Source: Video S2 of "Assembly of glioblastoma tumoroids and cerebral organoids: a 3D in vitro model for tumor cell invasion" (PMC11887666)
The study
The authors fuse a tumoroid grown from a patient's glioblastoma with a cerebral organoid made from human induced pluripotent stem cells, and use the fused assembloid to study how tumor cells behave in brain-like tissue that has no blood vessels or immune cells.

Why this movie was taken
It is one of a set of time-lapse recordings of individual cells and groups of cells, filmed near the border between tumoroid and organoid. The tumor cells come from patient SNUH-NG-65 and carry lentiviral GFP, shown here in grey; organoid cells are unlabelled, so they are not visible. Single panel. Each frame is a 2D maximum projection of 50 planes at 50 µm spacing, taken on a confocal high-content imager at 37 °C and 5% CO2. Sessions lasted 90 h at 30 min per frame; the exact span of this clip is not stated. No clock or scale bar is seen in the first and last frames. The white circle is the authors' annotation of the cell to follow.

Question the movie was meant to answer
How do the shape and position of the circled tumor cell behave over time?

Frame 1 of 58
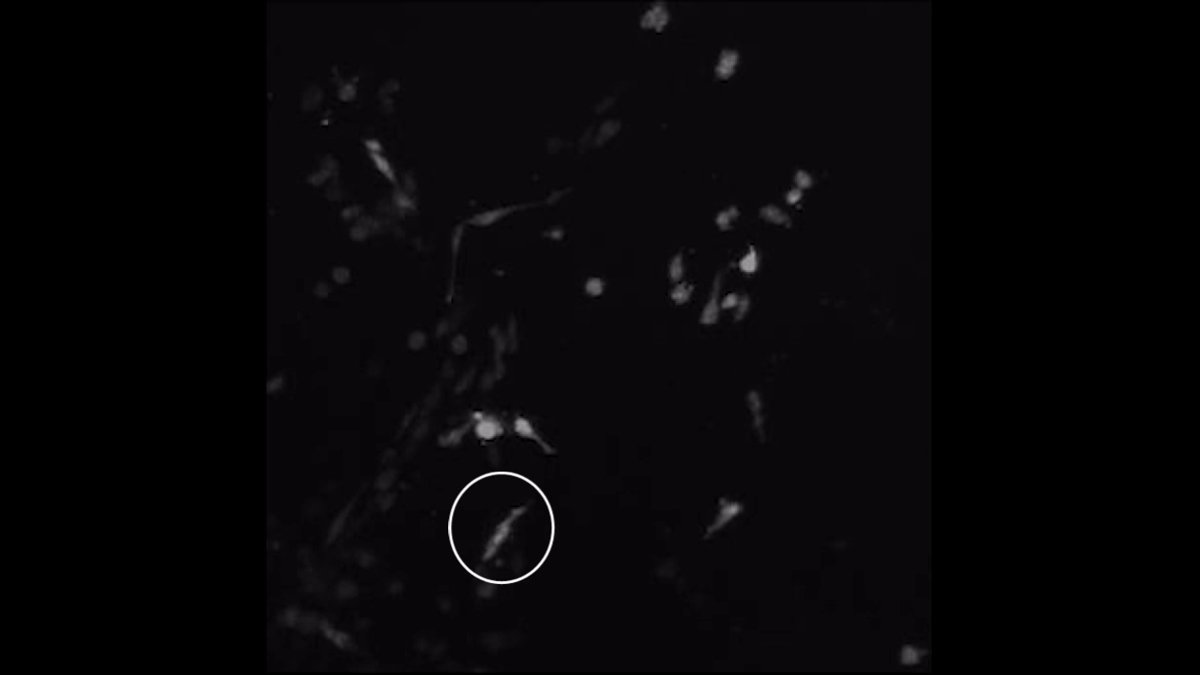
Glioblastoma cells from patient SNUH-NG-65 have left, or are leaving, their tumoroid and are scattered near its border with a cerebral organoid, whose neural cells surround them unseen because only the tumor cells carry GFP. Glioma cells generally invade brain singly or in loose groups: actin and microtubules push out a thin leading process, adhesions grip matrix or neighbouring cells, and myosin II contraction squeezes the nucleus through narrow gaps and pulls up the rear. With no vessels or immune cells here, any guidance must come from neural tissue, matrix or other tumor cells. The movie asks whether the circled cell keeps its shape and how far it moves.

At the start, the circled cell is a slender spindle with tapered ends, one drawn into a finer tip, a polarized shape that fits a migratory state but does not prove movement or reveal which end leads. Its neighbours span several states: one extends long processes with a sharp bend, perhaps following a tissue boundary; several have a round body with a single tail; others are round and could be resting, dividing or dying. The projection flattens a deep volume, so cells that seem adjacent may not touch, and movement in depth will be hidden.

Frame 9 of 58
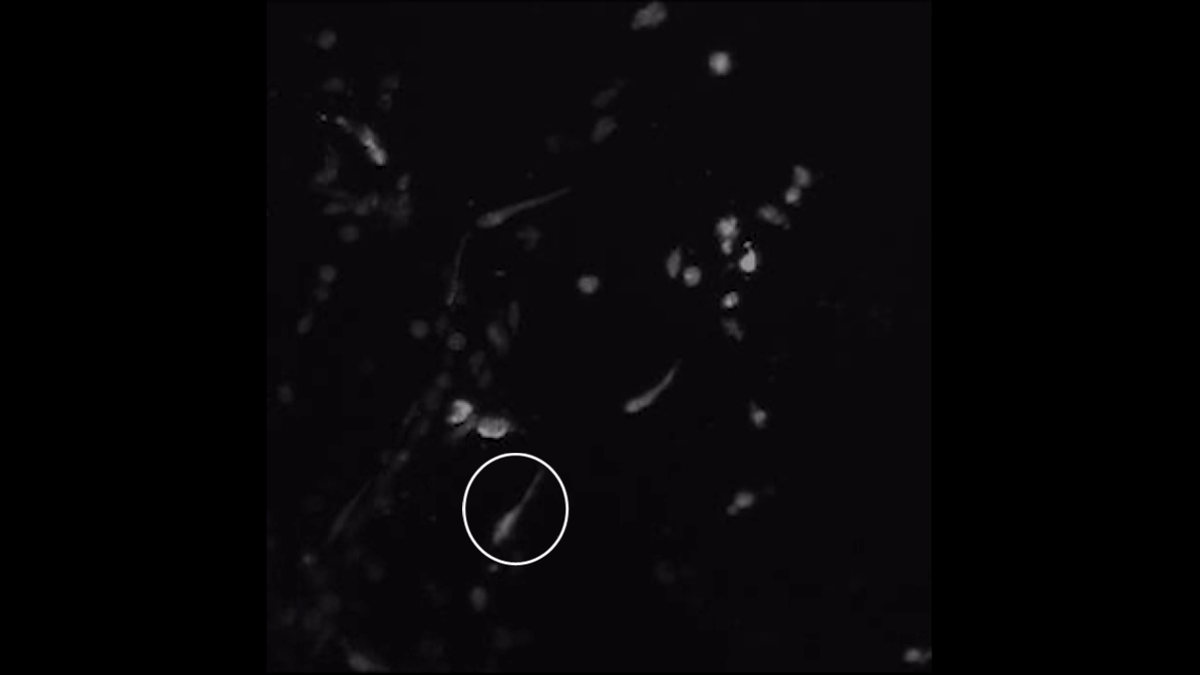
The circled glioblastoma cell is advancing along its own long axis, and its finer end now looks like the front. It pushes out a longer thin process while the cell body gathers behind it, turning the spindle into a thick rear with a slender leader; the rear end has moved forward only a little, less than the tip. This fits protrusion running ahead of rear retraction, probably microtubule-supported extension and actin-driven tip growth followed by myosin II contraction, though none of these is labelled.

A neighbour beside the bright cluster appears to have done this faster. Its body followed its thin process away from the cluster, then the cell swung to a new heading and travelled several times farther than the circled cell. Many round cells barely moved, so whole-tissue drift cannot explain this.

The sharply bent cell noted earlier now shows a gap at its bend, so it may be two cells, or one whose connecting process thinned beyond detection.

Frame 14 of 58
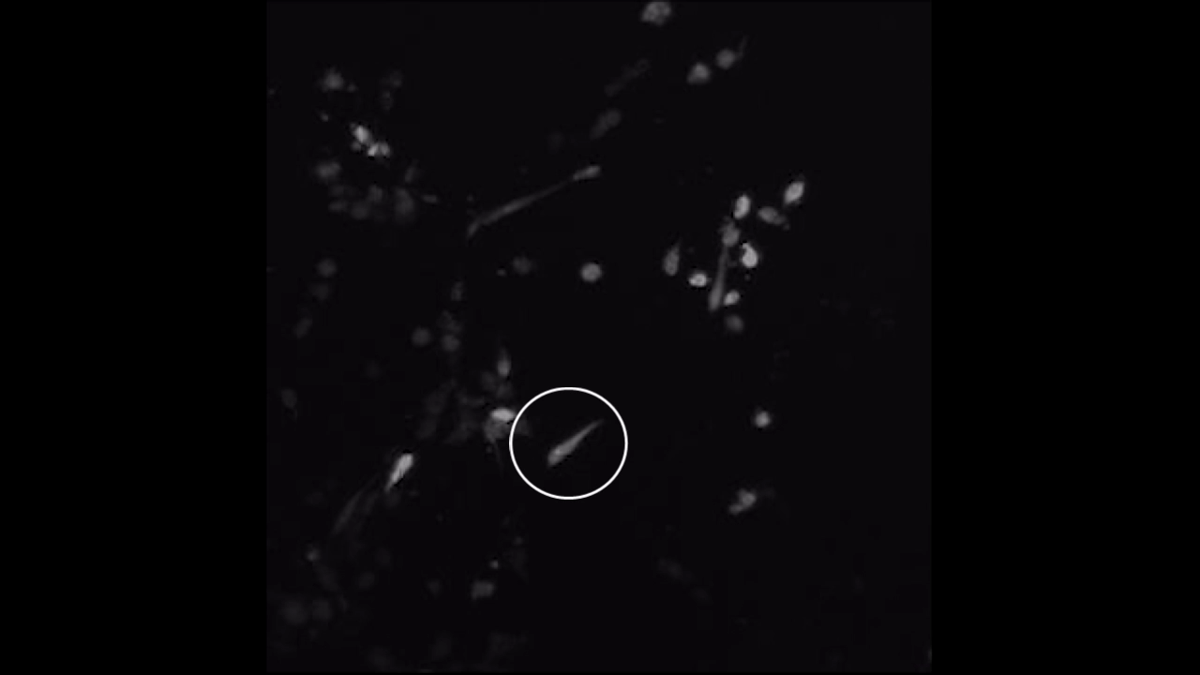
The circled glioblastoma cell has now completed the second half of its stride: the rear, which lagged earlier, has caught up. It moved slightly farther than the tip, so the cell shortened while advancing about one body length, and it kept its leader-first spindle while turning modestly. This supports rear release and contraction following protrusion, probably driven by myosin II.

The faster neighbour has turned again and pushed its leader among the round cells, perhaps following contacts or local cues. One bright cell of the adjacent pair elongated and left the opposite way from the circled cell, so no single tissue-wide gradient seems to set every heading.

A bright round cell became two-lobed, then two separate bodies, one bearing a thin process. This is probably division, though overlapping cells could separate similarly.

The bent cell has lost most of its lower arm while its far tip swelled, which favours one cell withdrawing its tail, but does not exclude two.

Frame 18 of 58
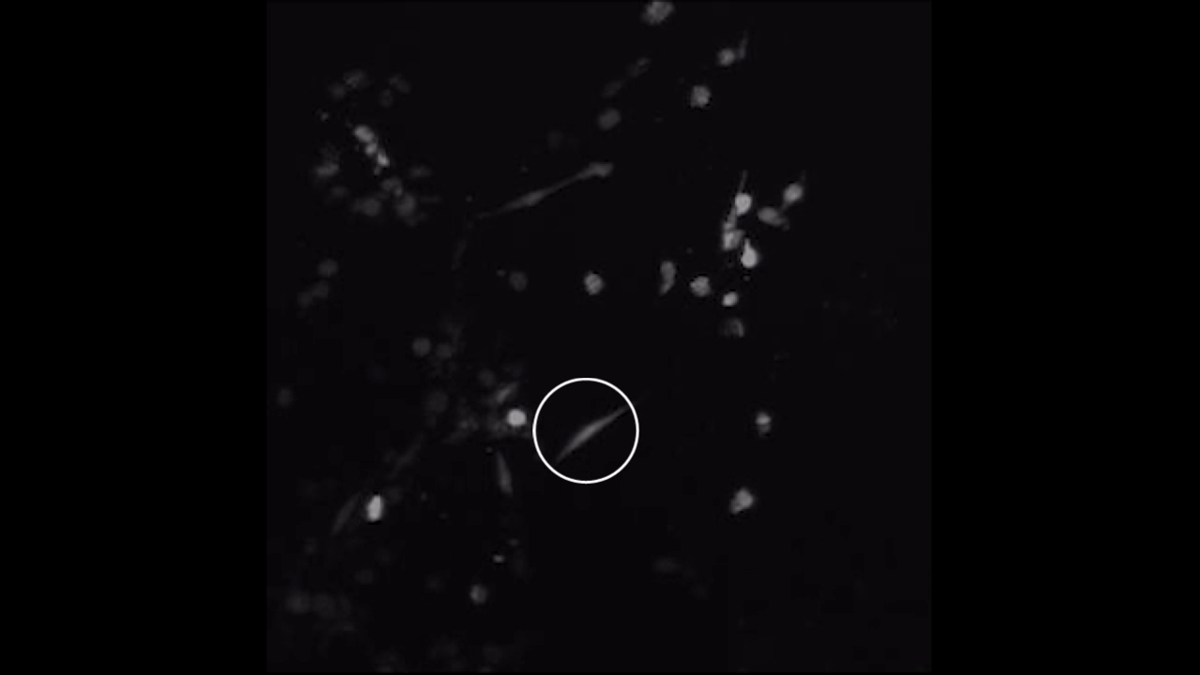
The circled glioblastoma cell has begun a second stride on nearly the same heading. Its leader has lengthened ahead, ending in a very faint tip, and its thickest part, probably holding the nucleus, has moved from the rear to mid-cell. The rear advanced much less and is drawn into a tapered tail, so the cell is longer again. This suggests that the nucleus enters the leader before the rear adhesions fully release, probably by actomyosin contraction. The change falls in one step between recorded images, so its pace within that step is unknown.

The faster neighbour's body has left its former place, and a thin process now extends beyond the round cells ahead, as expected if it followed its leader between them. In the bent cell, a swelling has moved toward the far tip, which supports body translocation that way; a faint lower arm persists, so a second cell remains possible.

The cell nearest the circled one has rounded up, perhaps before division or while pausing.

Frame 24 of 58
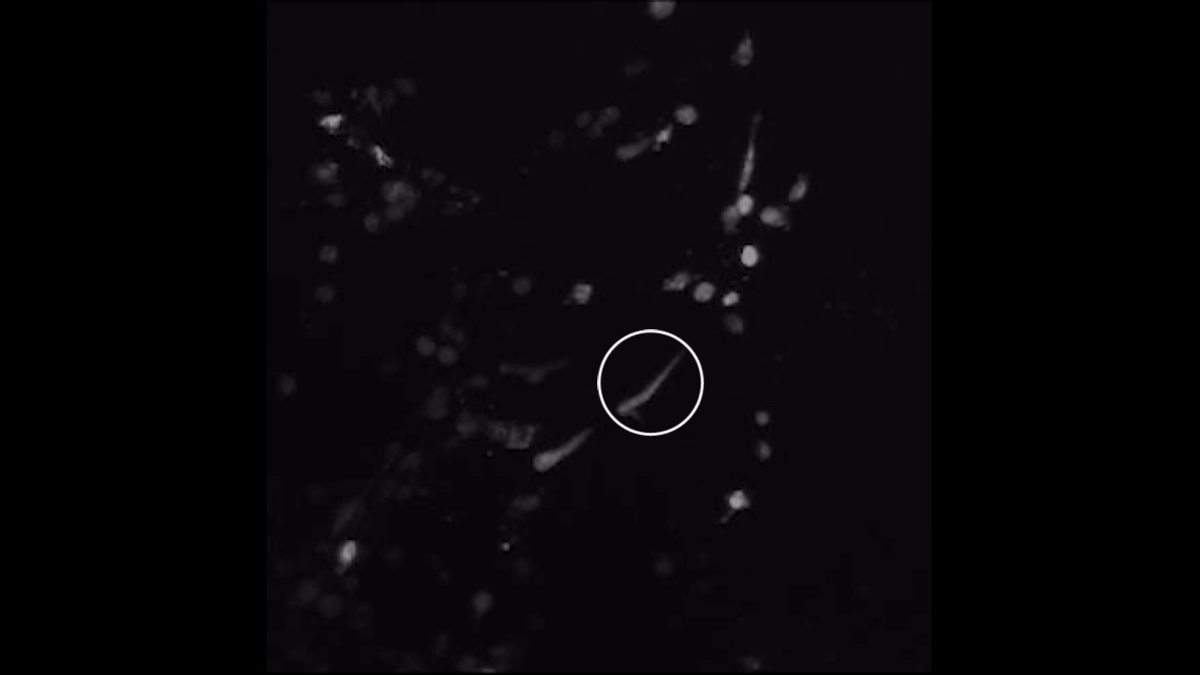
The circled glioblastoma cell has finished its second stride in two phases. It first drove its leader far ahead while the body moved only a little. The rear then released and advanced about twice as far as the tip, leaving the cell shorter, on a slightly steeper heading, with a small spur at the rear. This repeats the first stride, which makes stepwise extension and contraction more likely, probably with rear adhesions yielding to myosin II tension.

A second tumor cell now occupies nearly the stretch the circled cell vacated, a bulbous body with its leader aimed the same way. It may be following a track in the neural tissue or matrix, or responding to the same cue. It may be the neighbour that had rounded up, now repolarized, but a nearby spindle is also a candidate.

The faster neighbour's body has emerged beyond the round cells, behind its leader. The bent cell drew in its long tail as it advanced, further favouring one cell.

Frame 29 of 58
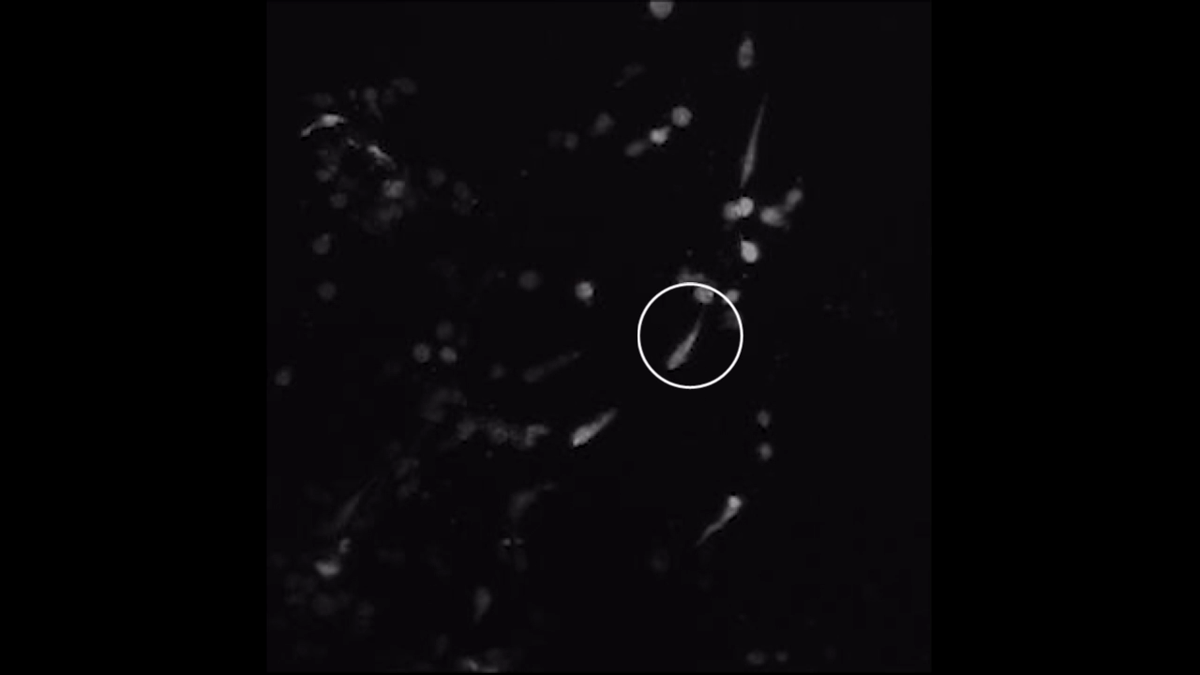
The circled glioblastoma cell has advanced again and steered as it went. Its rear moved farther than its tip, so it shortened into a thick-backed wedge and the rear spur disappeared. Its heading steepened, bringing the leader close to a round tumor cell. It may be reaching for that cell or following matrix that leads there, but contact cannot be judged in projection. Protrusion and rear retraction fall within one step between recorded images, so their order is hidden this time.

The follower repeats this pattern more slowly, pulling in its rear and shortening on its old heading. Two fainter cells now point roughly the same way, one having withdrawn a trailing process and one having extended a new leader, which makes a shared track or local cue more plausible. Against a universal cue, a round cell beyond them has grown a long process in nearly the opposite direction while its body stayed put.

The faster neighbour is in the extension phase: its tip advanced while its rear hardly moved.

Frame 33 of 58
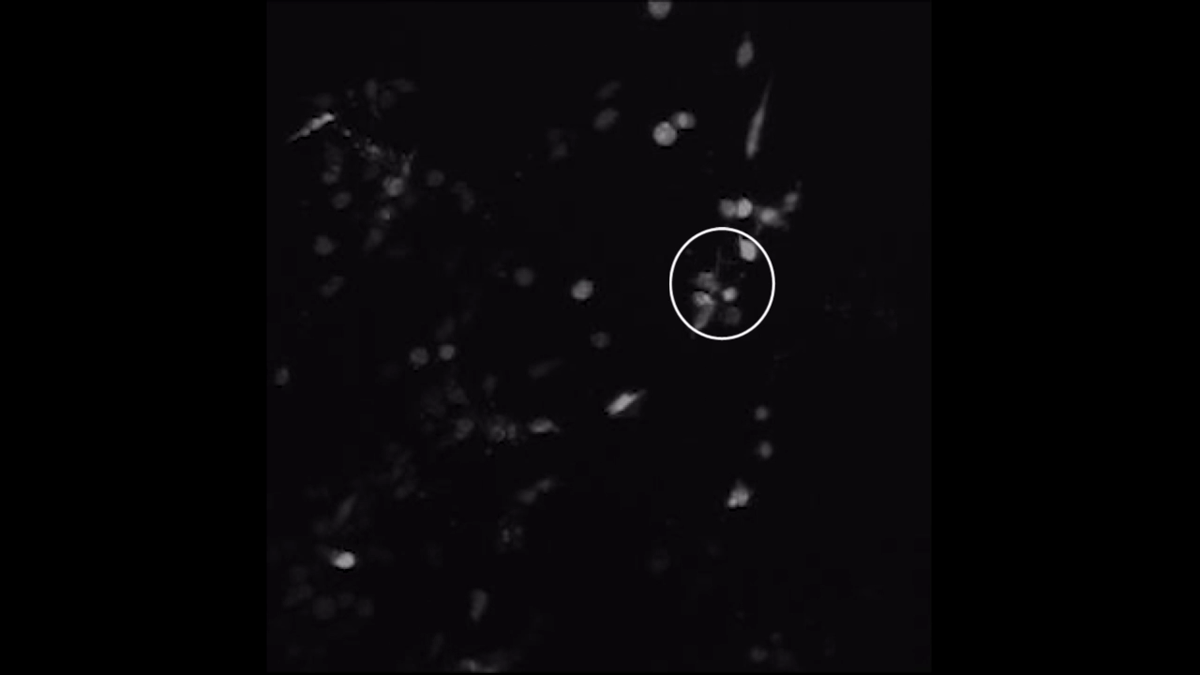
The circled glioblastoma cell has carried its body up to the group of round tumor cells its leader was approaching. Its rear moved well forward, leaving a short body partly merged with the nearest round cell. A hair-thin process has appeared on the far side of the group. It may be the leader threading between the round cells, as the faster neighbour's did, but no continuous link is visible and a round cell could own it. Only one new image falls in this interval and is then repeated, so the later stillness is not a pause by the cell.

The follower also advanced, shortening and gaining a faint skirt on one side, perhaps a broad protrusion or a cell beneath. The faster neighbour's rear moved farther than its tip, completing its extension-contraction cycle.

The bent cell has lost its long body and is now a bright ball where its swollen far tip lay, touching another round cell. It has probably moved all its contents forward and rounded up, either pausing or preparing to divide.

The cell with the opposite-pointing process withdrew it without moving its body and is now compact and lobed. That process was probably a failed probe, or was lost as the cell rounded for division or began dying.

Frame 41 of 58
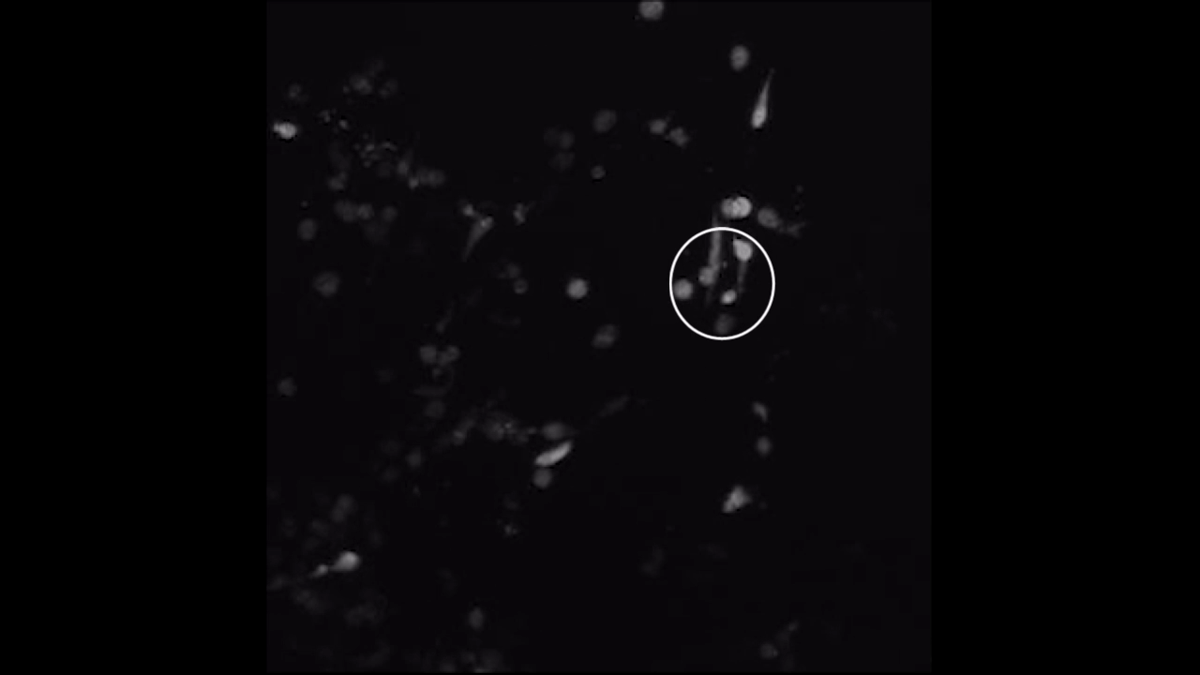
The circled glioblastoma cell is threading between the round tumor cells. Its body is now continuous with the thin process on their far side, so that process was very probably its leader. The leader lengthened to the next pair of round cells, then its thickest part, probably the nucleus, moved into it while a fine tail stayed at the gap. The rear, which had just come forward, then held its place for two recorded steps, where earlier steps had carried it well forward. This is the same leader-first, nucleus-later stride, probably slowed by tight surroundings or by rear adhesion.

The follower reversed and retreated well back down its route as a compact spindle, so it was not committed to the circled cell's track. A faint spindle left behind suggests that its earlier skirt belonged partly to another cell.

The bent cell most likely reversed too. The bright ball drew out into a spindle and travelled back along the path it had come, ending near the original bend with its body angled along the old lower arm. The shared path and corner suggest a physical track or boundary in the tissue. The round cell it had touched became two smaller bodies, perhaps by dividing. The lobed probing cell extended and withdrew another process, which makes dying or rounding for division less likely and repeated failed probing more so.

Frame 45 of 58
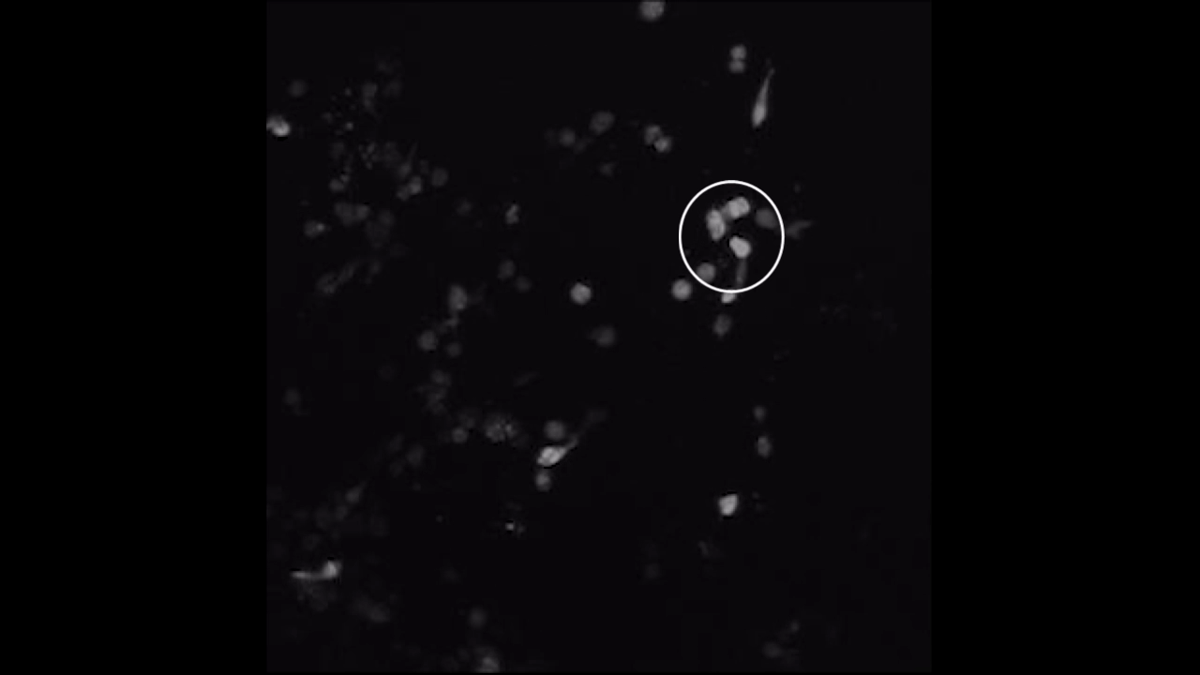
The circled glioblastoma cell has finished crossing the round-cell group by pulling itself onto its own leader. Its tip hardly advanced, but the tail left the gap and the cell shortened to about a third of its length, ending compact and bright beside the next pair. This is nearly pure rear retraction, probably rear adhesions yielding to myosin II tension. The round cell it passed stayed put, so they were separate cells. The brightening probably reflects GFP packed into a thicker body. A faint two-lobed outline and the lost leader could mean a pause, rounding before division or overlap with another cell.

A round cell farther ahead now appears as two touching bodies with about the same total GFP signal as before. It may be dividing, or may only have become lobed. The retreated follower rounded its body behind a thin process aimed back up its former route, either a renewed probe or a remnant of its retreat. A distant tailed cell advanced with its process in front, while the probing cell became more compact.

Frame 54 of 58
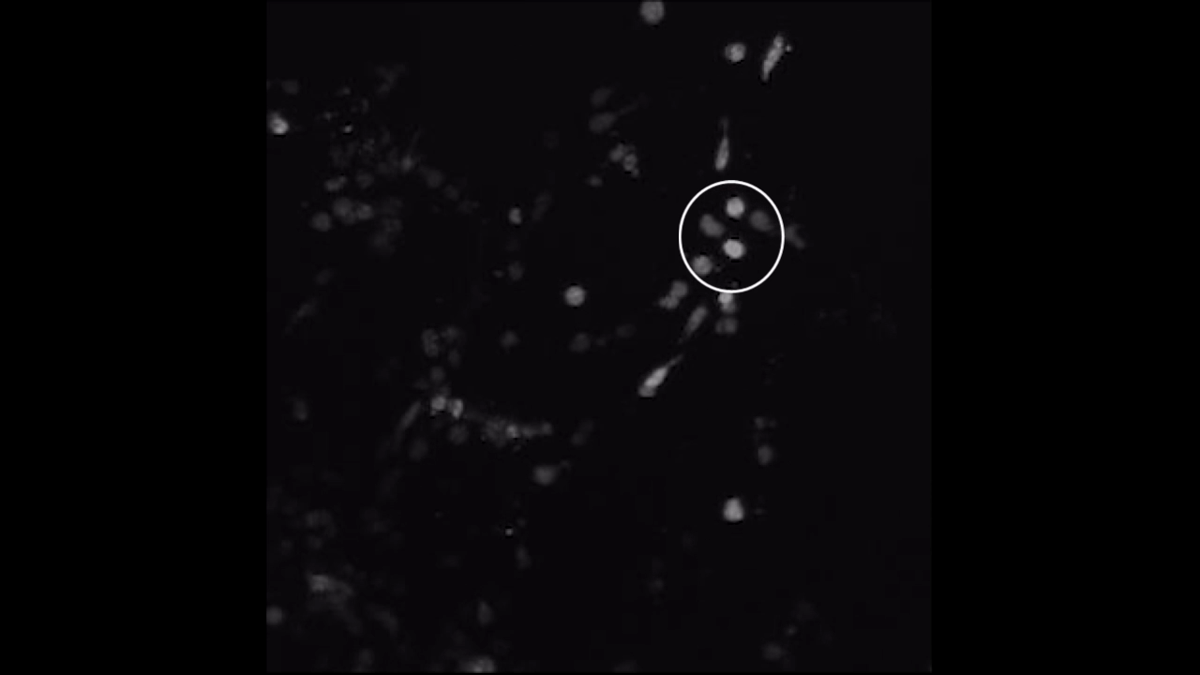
The circled glioblastoma cell has very probably left the group and resumed migrating. It hardly shifted in the first recorded step, though a short spike appeared ahead and a tail behind. Its bright body then emerged on the far side behind a new leader, and a full spindle is now clear of the marked area, pointing onward. A dim, lobed cell stayed behind beside a bright round one. It is probably the dim partner of the pair the circled cell had reached, so the two-lobed outline was probably overlap; a division inside the group is not excluded. Repolarizing so soon suggests that it neither adhered stably nor stopped migrating.

The follower's thin process is now best read as a renewed leader. Its body moved up its former route, compacted, extended again and pulled in its rear, outpacing the circled cell. Reversal was therefore temporary, and a track or local cue may persist. A fainter spindle has also appeared ahead of it, beside the gap the circled cell crossed.

A round cell near the group became two similar smaller bodies within one recorded step and both remain, probably daughters of a division, so proliferation and invasion coexist here. The paired bodies farther ahead appear as one again, so they may have been a lobed cell or two overlapping cells.

